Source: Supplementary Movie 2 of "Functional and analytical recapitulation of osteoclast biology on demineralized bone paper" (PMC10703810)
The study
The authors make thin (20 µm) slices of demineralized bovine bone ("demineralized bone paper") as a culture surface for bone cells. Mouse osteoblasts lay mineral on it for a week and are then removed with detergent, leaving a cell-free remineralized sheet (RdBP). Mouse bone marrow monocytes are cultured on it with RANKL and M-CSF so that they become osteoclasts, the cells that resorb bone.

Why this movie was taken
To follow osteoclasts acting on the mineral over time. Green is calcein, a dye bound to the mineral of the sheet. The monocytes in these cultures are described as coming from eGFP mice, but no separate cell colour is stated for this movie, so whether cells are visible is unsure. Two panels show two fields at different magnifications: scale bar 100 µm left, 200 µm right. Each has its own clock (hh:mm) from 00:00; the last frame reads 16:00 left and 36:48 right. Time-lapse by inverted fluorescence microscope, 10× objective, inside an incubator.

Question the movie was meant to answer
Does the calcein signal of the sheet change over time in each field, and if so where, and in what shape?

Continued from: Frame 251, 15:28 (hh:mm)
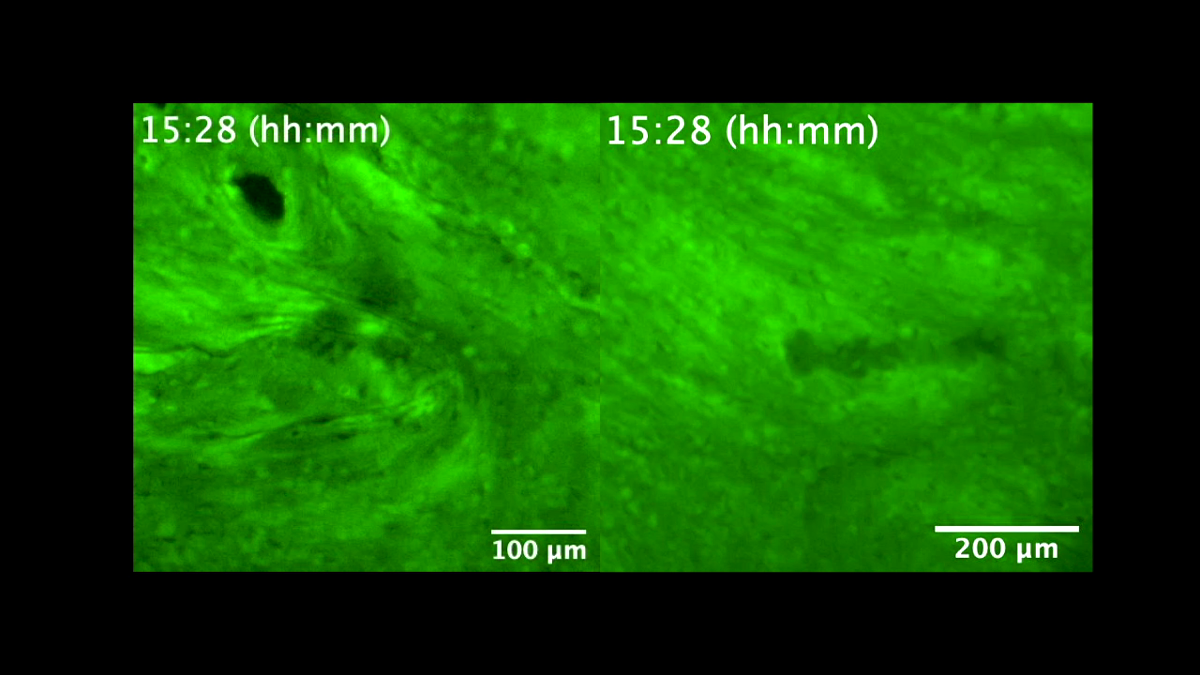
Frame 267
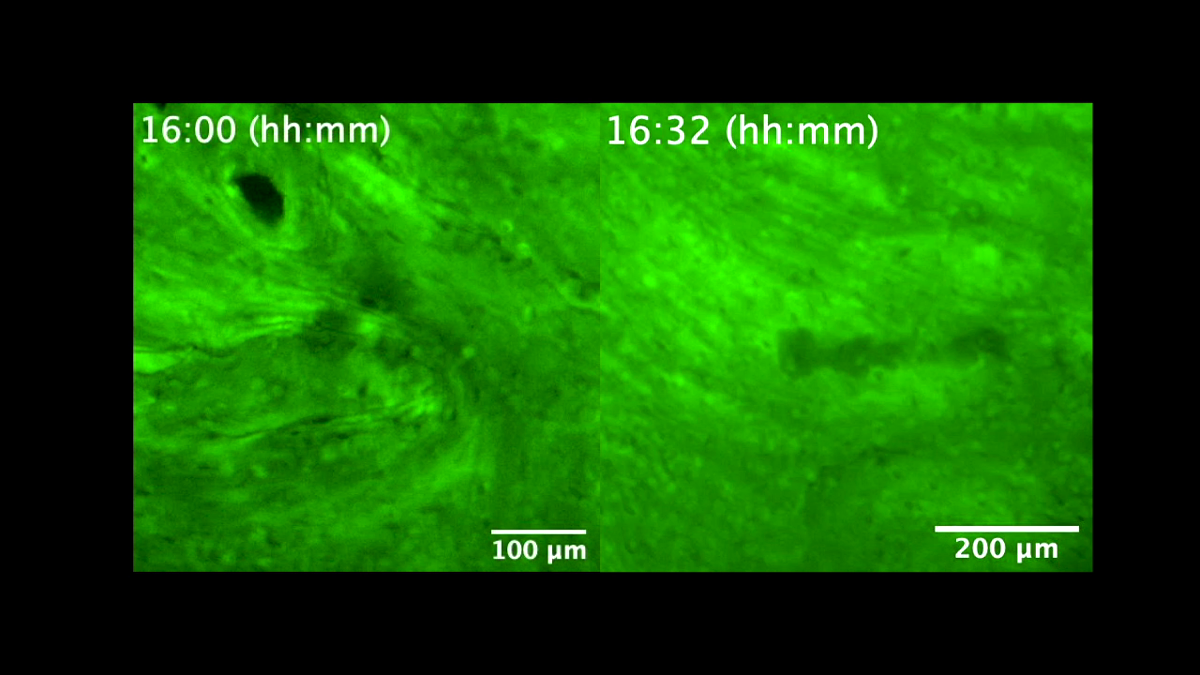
The osteoclast at the leading end of the wider-field track is probably still cutting, at a slower pace. Its pit front moves about 8 µm into bright mineral over this hour, in two small steps, while the loss behind stays in place. That supports the trench idea, though the pace is about half that of the hours before 14:56. The front is now blunt, about 60 µm across, and its newest strip is paler than the lobe behind it. Mineral there is probably only partly dissolved, and this weakens my guess that acid quenching makes the cell's current position darkest.

The first pit regains contrast as the sheet brightens, so its recent paling was at least partly optical rather than recovering calcein. A bright patch about 30 µm wide appears beside it, possibly a cell.

In the higher-magnification field, which ends at 16:00, the pits persist without clear spread: a lasting cluster of local mineral loss, not a trench.

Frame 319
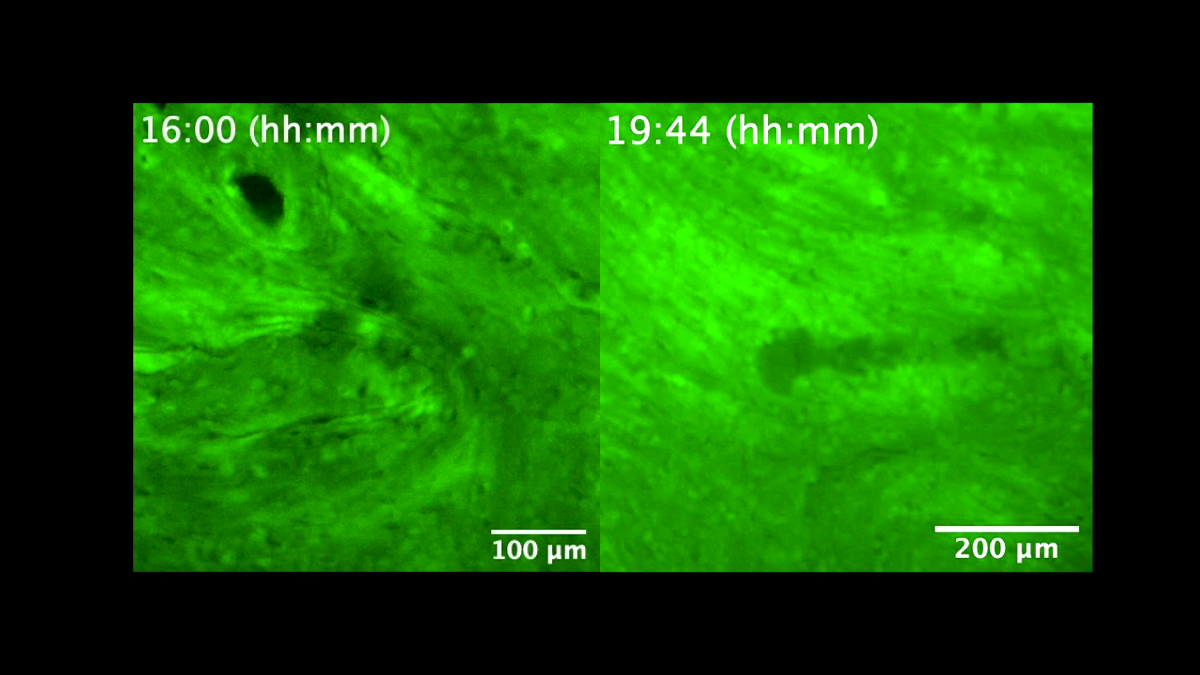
The osteoclast at the leading end of the wider-field track is probably still moving and dissolving mineral as it goes. The front of the calcein loss advances about 30 µm into bright mineral over these three hours, at a fairly steady 10 µm per hour, bringing the track to nearly 350 µm. The strip that was paler at 16:32 becomes as dark as the lobe behind it by about 18:00, which supports partial dissolution that then deepens.

From about 18:00 the lobe also bulges to one side, growing from roughly 65 to 90 µm across and turning from blunt to rounded. The cell may be spreading its sealed zone or starting to turn; a second osteoclast joining it would look similar. The narrower loss behind persists without widening, as expected of a trench the cell has left, and its slight paling coincides with brightening of the whole sheet.

The bright patch I suggested might be a cell flickers in place rather than moving, which weakens that reading. The higher-magnification field is held at 16:00 and adds nothing new.

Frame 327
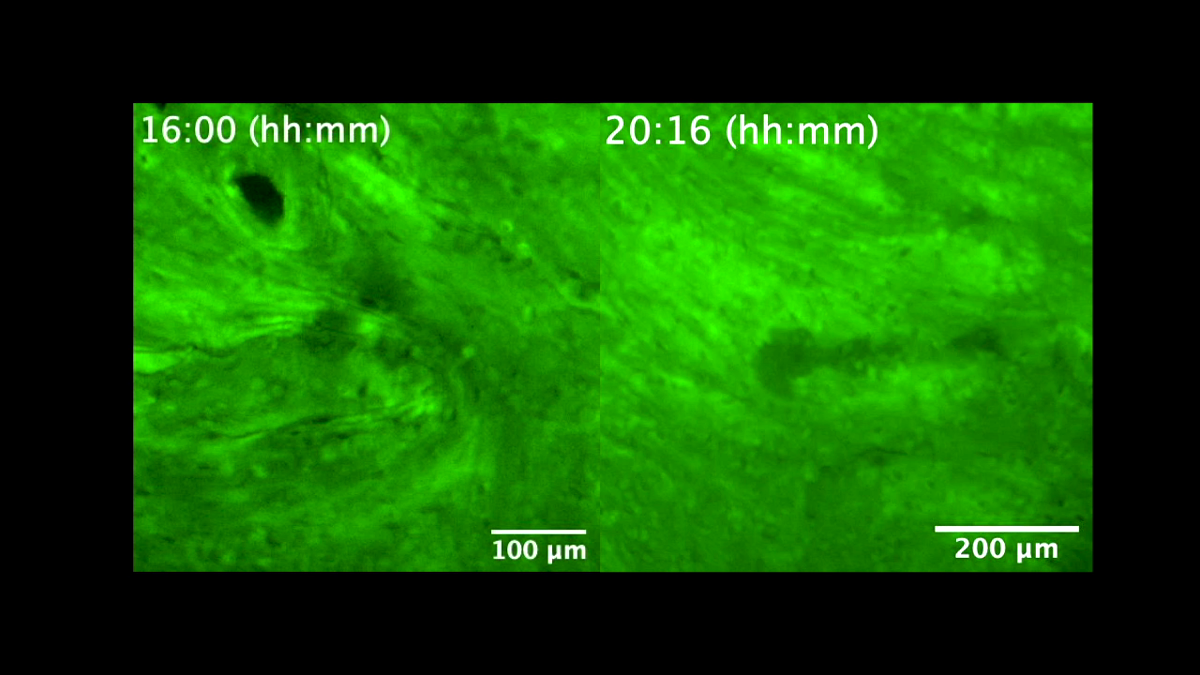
The osteoclast at the leading end of the wider-field track advances little at its front in this half hour, but its side bulge keeps spreading. At its recent pace of about 10 µm per hour the front would have cut only about 5 µm further, and it moves some 3 µm, so a pause cannot be told from slow progress. The bulge meanwhile extends by about 6 µm and darkens, so that the strongly calcein-poor part of the lobe grows by roughly a quarter. The cell is probably shifting or widening its sealed zone toward that side. The lobe keeps a rounded front and is now a little over 90 µm across.

The narrow loss behind it stays in place without widening, as expected of lasting mineral removal. The first pit looks darker, but the whole sheet dims in the same step, so this is not evidence that a cell has returned to resorb there. A compact bright body in the mineral away from the track blurs into a diffuse patch, which could be a cell lifting off or simply a focus change.

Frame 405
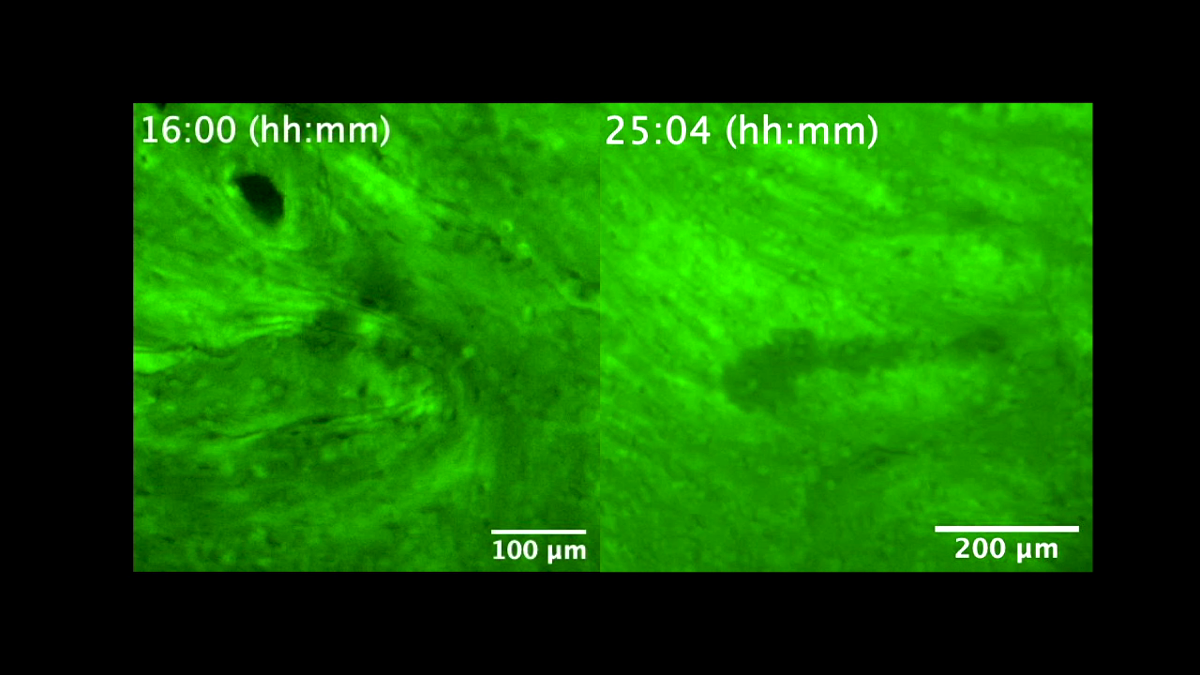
The osteoclast at the leading end of the wider-field track has probably turned while continuing to dissolve mineral. Its front of calcein loss advances about 45 µm in under five hours, again near 10 µm per hour, so the small step at 20:16 was slow progress rather than a lasting pause. The front grows out from the side bulge, while the opposite shoulder stays fixed as dim, probably resorbed surface. The track therefore bends and now spans nearly 400 µm.

The bulge was probably the start of this turn, with the cell relocating its sealed, acidified zone; a second osteoclast joining there remains possible. The new course crosses the oblique streaks, whereas the straight stretch before it lay along a band that was already dim. On similar sheets trenches tend to run along the collagen fibres (PMC11235081), so the grain may have guided the straight stretch but does not appear to dictate the turn.

The loss behind persists and looks more continuous toward the first pit, but fine texture also softens by 25:04, so defocus could blend the patches.

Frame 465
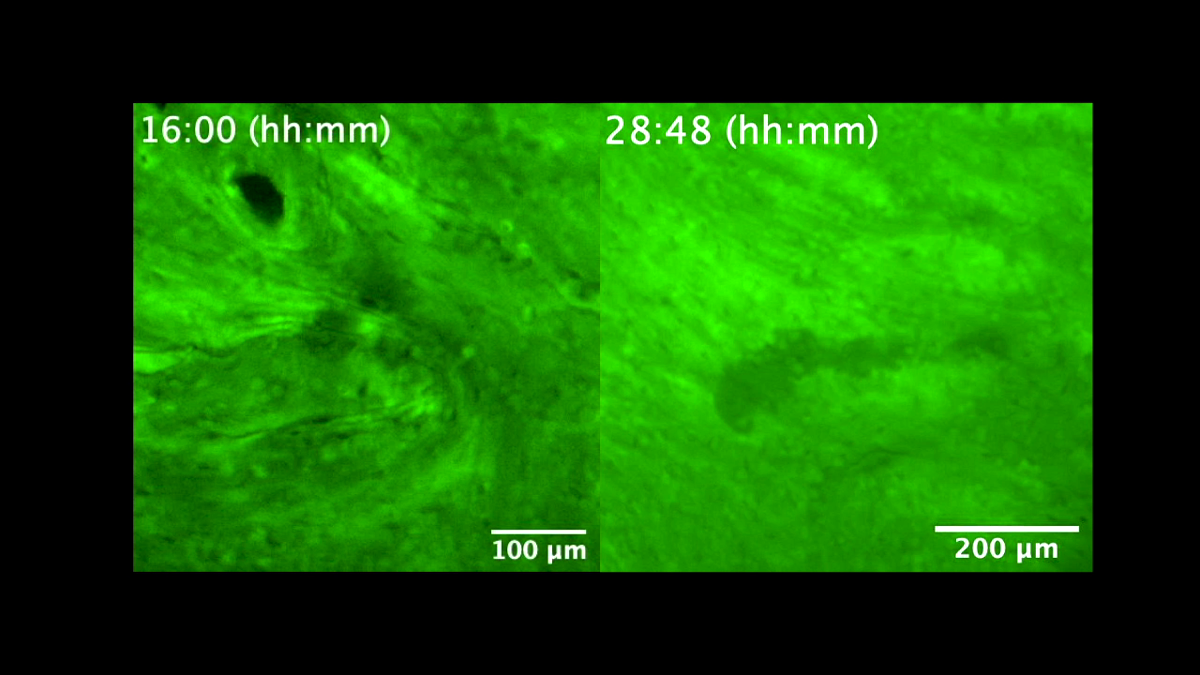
The osteoclast at the leading end of the wider-field track is probably still resorbing and tightening its turn. The front of calcein loss advances about 40 µm in under four hours, near 10 µm per hour, so its pace is unchanged. From about 26:40 the new loss grows from the outer side of the bend as a tongue narrower than the 90 µm lobe. By 28:16 its tip curls back toward the inner side, making a hook around a small bay of mineral that stays bright.

That spared bay suggests the cell relocates its sealed, acidified zone along a curved path instead of enlarging one pit in all directions. It could also be one edge of the cell extending while the rest stays put, and no cell outline settles this.

The older trench neither widens nor refills. The first pit is paler at 28:48, but fine texture softens in the same step, so this is probably at least partly defocus.

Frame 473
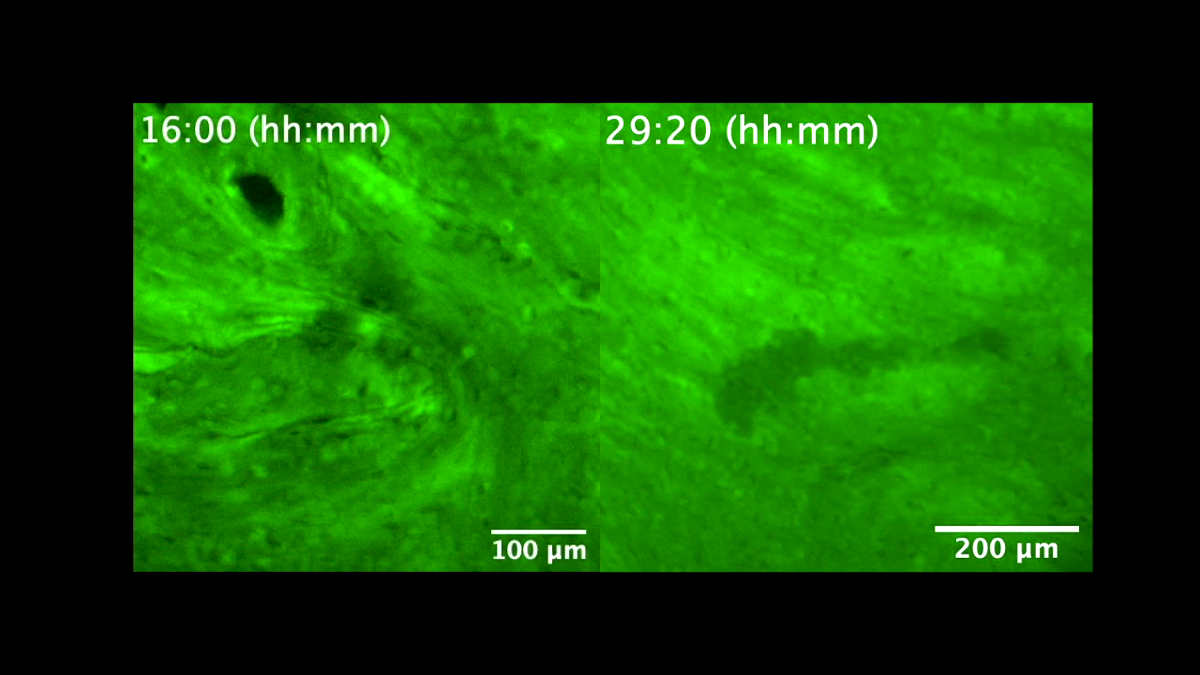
The osteoclast at the leading end of the wider-field track makes no clear advance in this half hour. At its recent pace of about 10 µm per hour it would have dissolved only some 5 µm more mineral, too little to separate slow progress from a pause. The outer edge of the bend stays in place and the bay of mineral inside the hook remains bright, so the turn is neither completed nor filled in.

The resorbed lobe changes from evenly dim with a smooth outline to mottled with a ragged edge. This could be uneven mineral left on the pit floor, or a cell over it shifting or retracting. The whole sheet dims and its fine texture sharpens in the same step, however, so refocusing is the simpler reading. The first pit regains contrast too, so its paling at 28:48 was partly defocus, with the mineral loss there lasting.

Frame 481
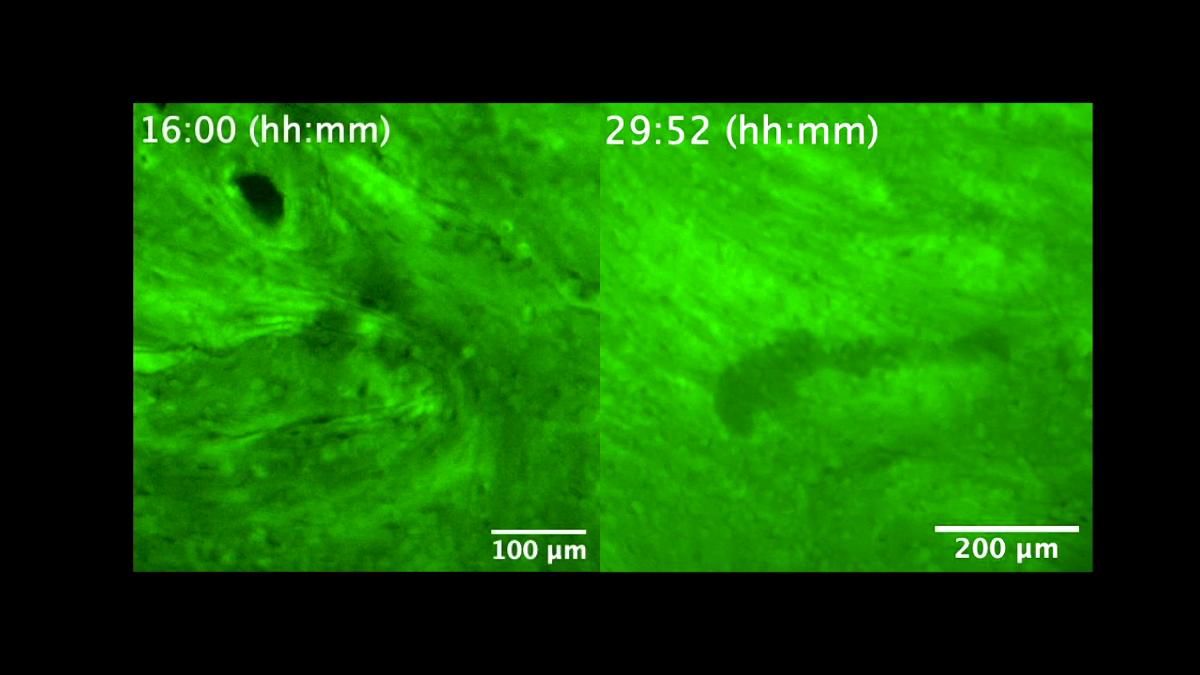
The osteoclast at the leading end of the wider-field track makes no measurable advance in this half hour. Neither the calcein-poor tip nor the outer edge of the bend moves, and the bay inside the hook stays bright. At its earlier pace of about 10 µm per hour the cell would have cut some 5 µm, so it has probably slowed or paused, though one step is little to judge by.

The lobe has returned from mottled and ragged to evenly dim with a smooth outline, as the whole sheet brightens and its fine texture softens. This reversal favours refocusing over a cell shifting or retracting as the cause of the mottling at 29:20. The narrow trench behind neither widens nor refills, consistent with lasting mineral loss where the cell has probably already passed.

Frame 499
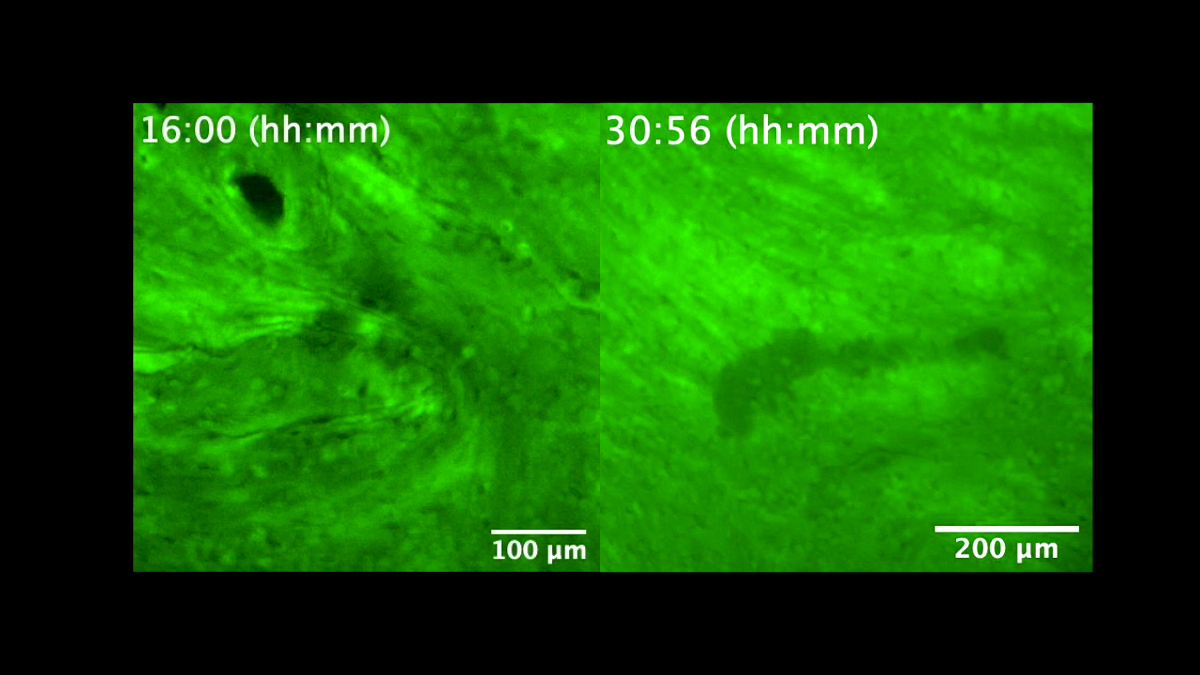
The osteoclast at the leading end of the wider-field track adds at most a few micrometres of mineral loss at its tip over this hour, so its advance has nearly stalled. The calcein-poor tip becomes blunter and slightly fuller while the outer edge stays put. Across the bend the loss keeps its gradient, deepest in an outer band and shallower toward the inner side, so that side has not regained calcein overall.

By 30:56 the inner side looks mottled and ragged because small bright spots are scattered over it. These could be mineral left on an unevenly dissolved floor, or small cells lying on the resorbed surface. The sheet dims and sharpens in the same step, as at 29:20 when similar mottling reversed, so refocusing probably makes them visible; nothing here requires an osteoclast to have drawn back. The first pit darkens again too, while the narrow trench stays in place, consistent with lasting loss there.

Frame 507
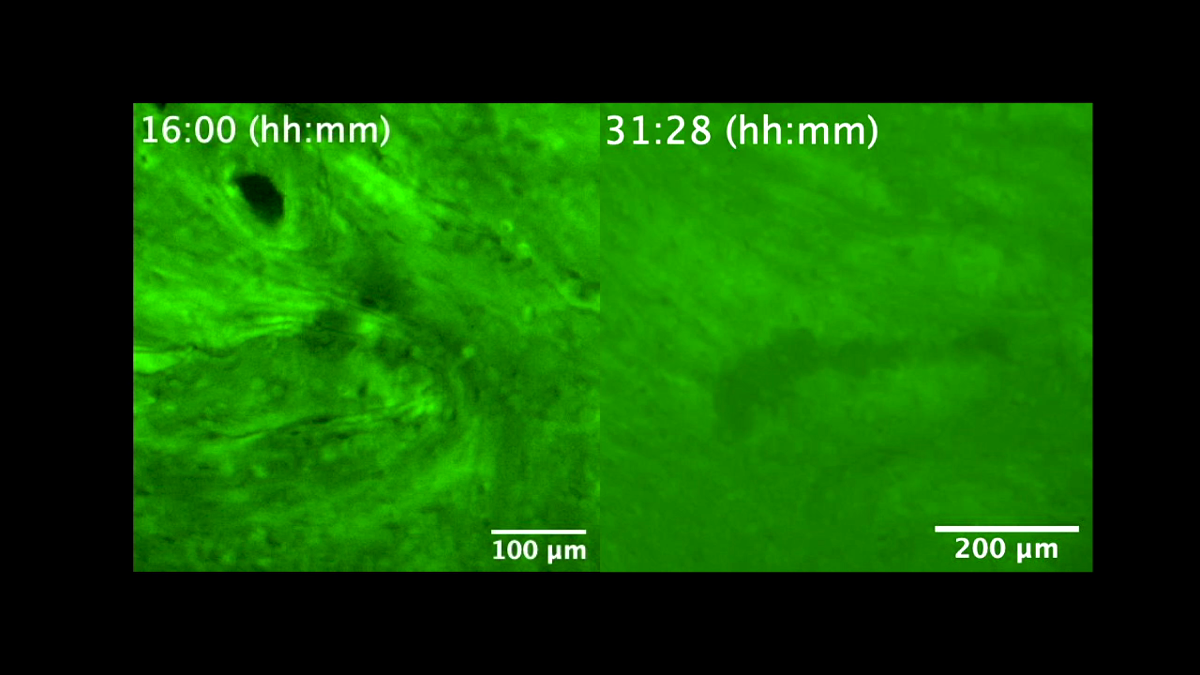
The osteoclast at the leading end of the wider-field track shows no measurable advance in this half hour, and the track keeps its bent course and length. Calcein dims and loses contrast across the whole sheet in a single step, in untouched mineral as much as around the track. A single osteoclast acidifies only the small area it seals, so it could not do this. Defocus, with an illumination drop, is the likely cause, because the sheet's fine streaks blur too.

The outer edge of the bend and the narrow trench stay in place despite the blur, as expected where mineral is permanently gone. The small bright spots inside the lobe fade and its tip becomes indistinct, so this time point cannot settle whether the spots at 30:56 were residual mineral or small cells. That test needs a sharp time point.

